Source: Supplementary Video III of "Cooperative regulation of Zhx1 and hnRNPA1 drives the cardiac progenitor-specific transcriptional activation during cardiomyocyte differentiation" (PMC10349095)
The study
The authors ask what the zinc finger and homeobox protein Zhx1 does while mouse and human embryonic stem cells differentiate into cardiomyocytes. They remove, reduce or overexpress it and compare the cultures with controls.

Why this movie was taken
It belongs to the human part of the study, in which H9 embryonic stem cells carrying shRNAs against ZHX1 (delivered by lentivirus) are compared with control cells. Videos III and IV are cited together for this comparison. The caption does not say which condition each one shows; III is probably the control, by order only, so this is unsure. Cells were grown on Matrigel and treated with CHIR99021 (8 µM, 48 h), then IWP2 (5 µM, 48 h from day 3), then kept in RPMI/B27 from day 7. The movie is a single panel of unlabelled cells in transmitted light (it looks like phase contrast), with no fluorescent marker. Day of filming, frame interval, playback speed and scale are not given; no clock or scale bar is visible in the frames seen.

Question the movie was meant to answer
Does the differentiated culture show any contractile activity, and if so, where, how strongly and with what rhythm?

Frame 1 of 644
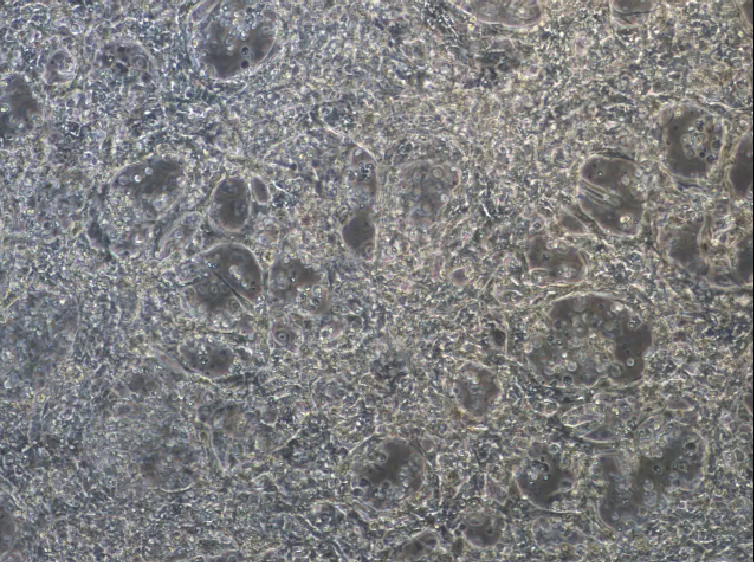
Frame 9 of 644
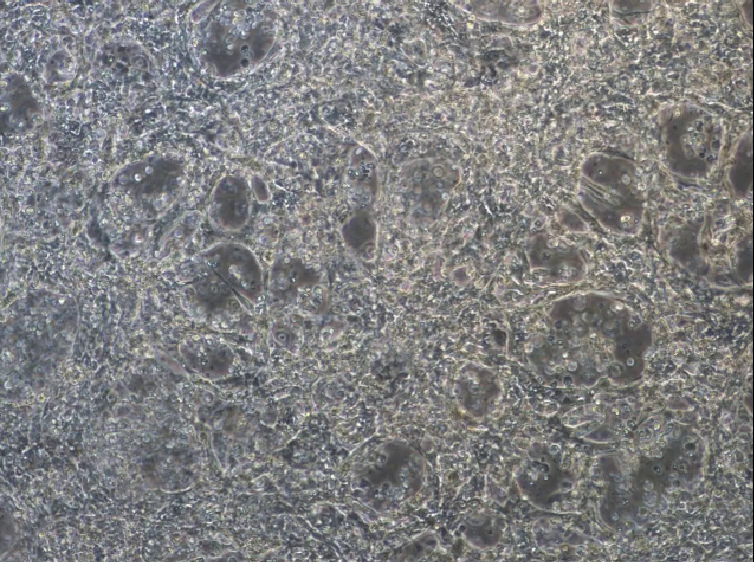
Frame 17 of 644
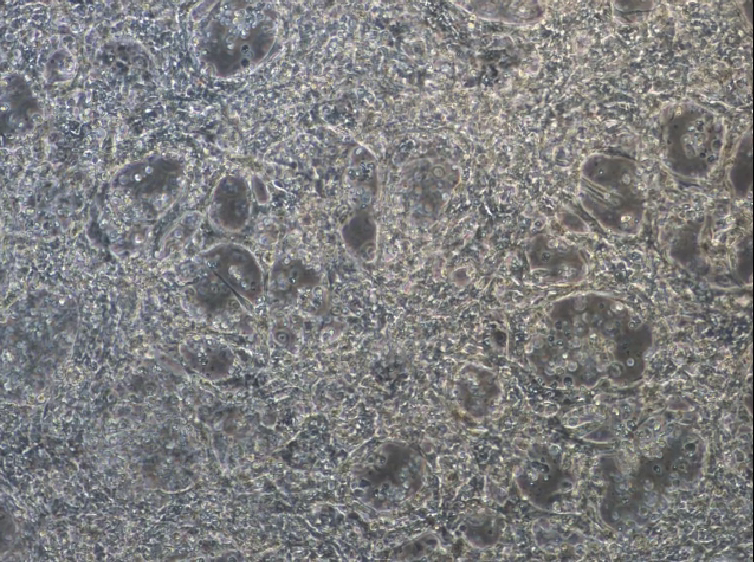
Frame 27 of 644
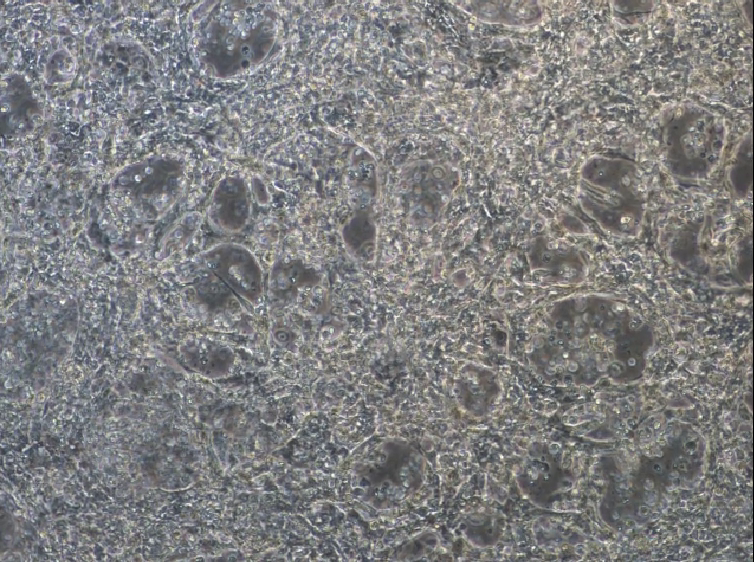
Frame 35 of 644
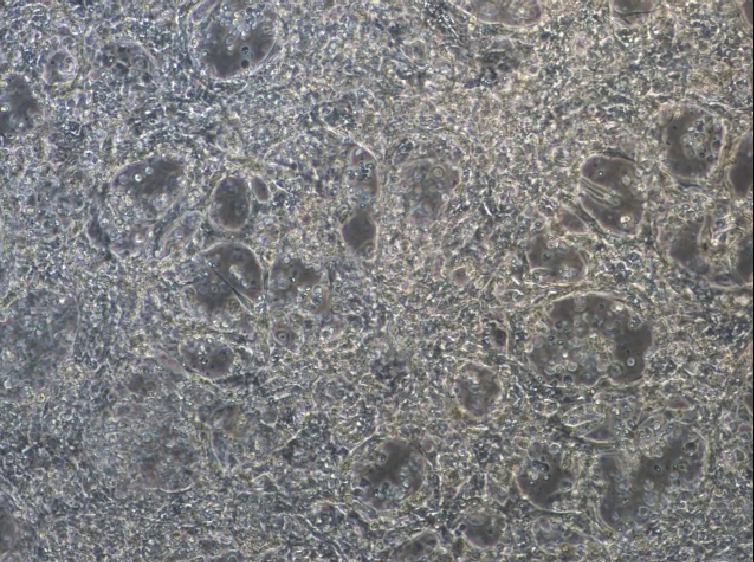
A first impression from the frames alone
Contraction crosses the field as a very slow wave, taking most of a beat cycle. Seen, by the measurements in the notes: shortening needs about 22 frames to cross, against a mean cycle of about 35, and keeps the same direction in all 18 waves. Established: well-coupled cardiomyocyte sheets normally activate a microscope field almost at once compared with the beat period. Inference: conduction is probably slow because cells are immature, gap-junction coupling is weak, or non-muscle cells and gaps lengthen the path. Another possibility is that stretch from contracting neighbours helps trigger the next cells, so that the wave is partly mechanical. The absolute speed is unknown without scale and frame interval.

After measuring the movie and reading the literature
Each heartbeat crawls across the sheet of cells
In one film of heart cells grown from human stem cells, contraction crept across the field from bottom to top in all 17 beats that could be followed fully, taking most of a beat each time, but the film does not show whether an electrical signal really travels that slowly.

The film shows contraction only. No electrical or calcium signal, scale, frame interval, day or condition is available, so the cause of the slow wave is untested.

What is seen is clear. The sheet beats 18 times, every 35.5 frames. In 17 of 17 complete beats, shortening starts at the bottom edge and moves to the top, in all three vertical strips and in 26 of 26 block columns. It takes 20.8 +/- 1.6 frames for 384 pixels, or 0.62 of a beat, about 0.88 extrapolated to the full field. The next wave starts at the bottom while the last is leaving at the top.

The front lies parallel to the image rows, so camera readout was a serious worry. The picture refreshes about every four frames; a row skew of that size yields only 0.11-0.12 of a beat, synchronous motion none, and an imposed slow wave is recovered. In Video IV a beating patch shows lags within +/-0.3 frame, where equal windows here show 6-10. That patch may be a single small contractor, so it controls the camera better than the tissue.

Strain does weaken upward, to 0.71 of its lower value. Purely viscous towing with this delay would leave about 2%, so cells along the path probably contract in turn.

The delay is a fraction of a beat, so playback speed cancels. With 10-micrometre cells, judged by eye, and true periods of 0.5-2 s, the front moves at about 0.4-2.5 mm/s (inference). The nearest paper opened reports 35 mm/s at day 18 in hESC sheets, rising with age. No plausible beat period closes that gap.

Slow spread in an immature, gap-filled sheet is the best explanation, at about 55%. A phase gradient among pacemaking cells, stretch-aided spread and mismatch between electrical and mechanical order remain; contraction order need not follow electrical order. Beat-to-beat tests do not settle it: longer intervals go with shorter delays (r = -0.40, not significant; -0.57), but measurement error biases this. A link from top arrival to the next bottom start, expected for a rotating wave, is absent by one method (r = -0.15) and present by another whose filtering can create it (r = 0.65).

None of the source-paper passages and figures opened reports the wave. Supplementary Fig. S3, the human experiment, was not available. The wave appears in 1 of 5 films and says nothing about ZHX1.

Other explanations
1. Phase wave among weakly coupled pacemaking cells (about 22%). Direction and phase fit equally well. A fixed phase gradient predicts longer delay with longer period; measured r = -0.40, p = 0.11 and r = -0.57, p = 0.02, the opposite sign, but onset error enters both variables and biases r downwards, and the second is narrow-band filtered. Same-wave interval correlation 0.47, p = 0.06 and 0.72, p = 0.002 suits conduction, but shared drift would also give it. Undecided.
2. Stretch-aided spread (about 10%). Stretch precedes shortening, but any contraction wave would do this. Untested.
3. Towing, or contraction lag behind near-synchronous excitation (about 9%). A purely viscous (diffusive) spread losing 0.62 cycle would shrink to about 2% (calculation); the measured top/bottom ratio is 0.71, about 0.6 by fundamental. This excludes simple towing, not electrical-contraction mismatch, which PMC7511828 shows can reorder contraction.
4. Camera readout (about 4%). Skew of one refresh gives 0.11-0.12 cycle; Video IV shows none.
Source question, separate from these: one arm of a re-entrant circuit, about 20%. Half-rise intervals give no link from top arrival to next bottom onset (r = -0.15, p = 0.57); narrow-band phases give r = 0.65, p = 0.009, as re-entry predicts, but such filtering correlates neighbouring intervals by itself. Conflicting, so open.

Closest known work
Nearest: PMC5339708 (passages opened). hESC-cardiomyocyte monolayers on electrode arrays, about 35 mm/s at day 18, up to 120 mm/s at day 28. Same: slow conduction in young hESC sheets. Differs: electrical, older, at known scale, and over ten times faster than the estimate here. What is left as new: a contraction wavelength about the size of one microscope field, in one film.
- PMC4585316 (passages): mouse ES cardiomyocyte strands 5.5 cm/s against 34.9 cm/s.
- PMC9031673 (passages): review, low Cx43, about 5 cm/s.
- PMC7511828 (passages): phase-contrast motion with field potentials; contraction order need not match electrical order; 0.19-0.23 m/s at 44-66 days.
- PMC7210299 (read in part): hiPSC sheets mapped from day 10; cluster gaps delay waves.
- PMC7031392 (passages): travelling waves circulating in hiPSC tissue rings, several at once in 3-5 mm rings; relevant to re-entry.
- PMC9299844 (passages): rigid substrates give multiphasic local motion.
- PMC4201087 (opened, only a reference-list passage returned).
- PMC7070090, PMC4452796 (abstracts only).

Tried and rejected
- Displacement phase: rejected, sign flips by location; strain used.
- Synchronous motion and row skew: simulated, cannot give the delay. The synchronous test is a weak positive control for towing, as it has no viscosity.
- Viscous towing: rejected by amplitude.
- Slow playback: cancels in a cycle fraction (inference).
- Conduction against phase wave, and re-entry: two timing methods disagree in strength; neither is used as evidence.
- Scale from autocorrelation: no peak.
- Literature searches for a slower published value or a mechanical heartbeat wave: no direct match.

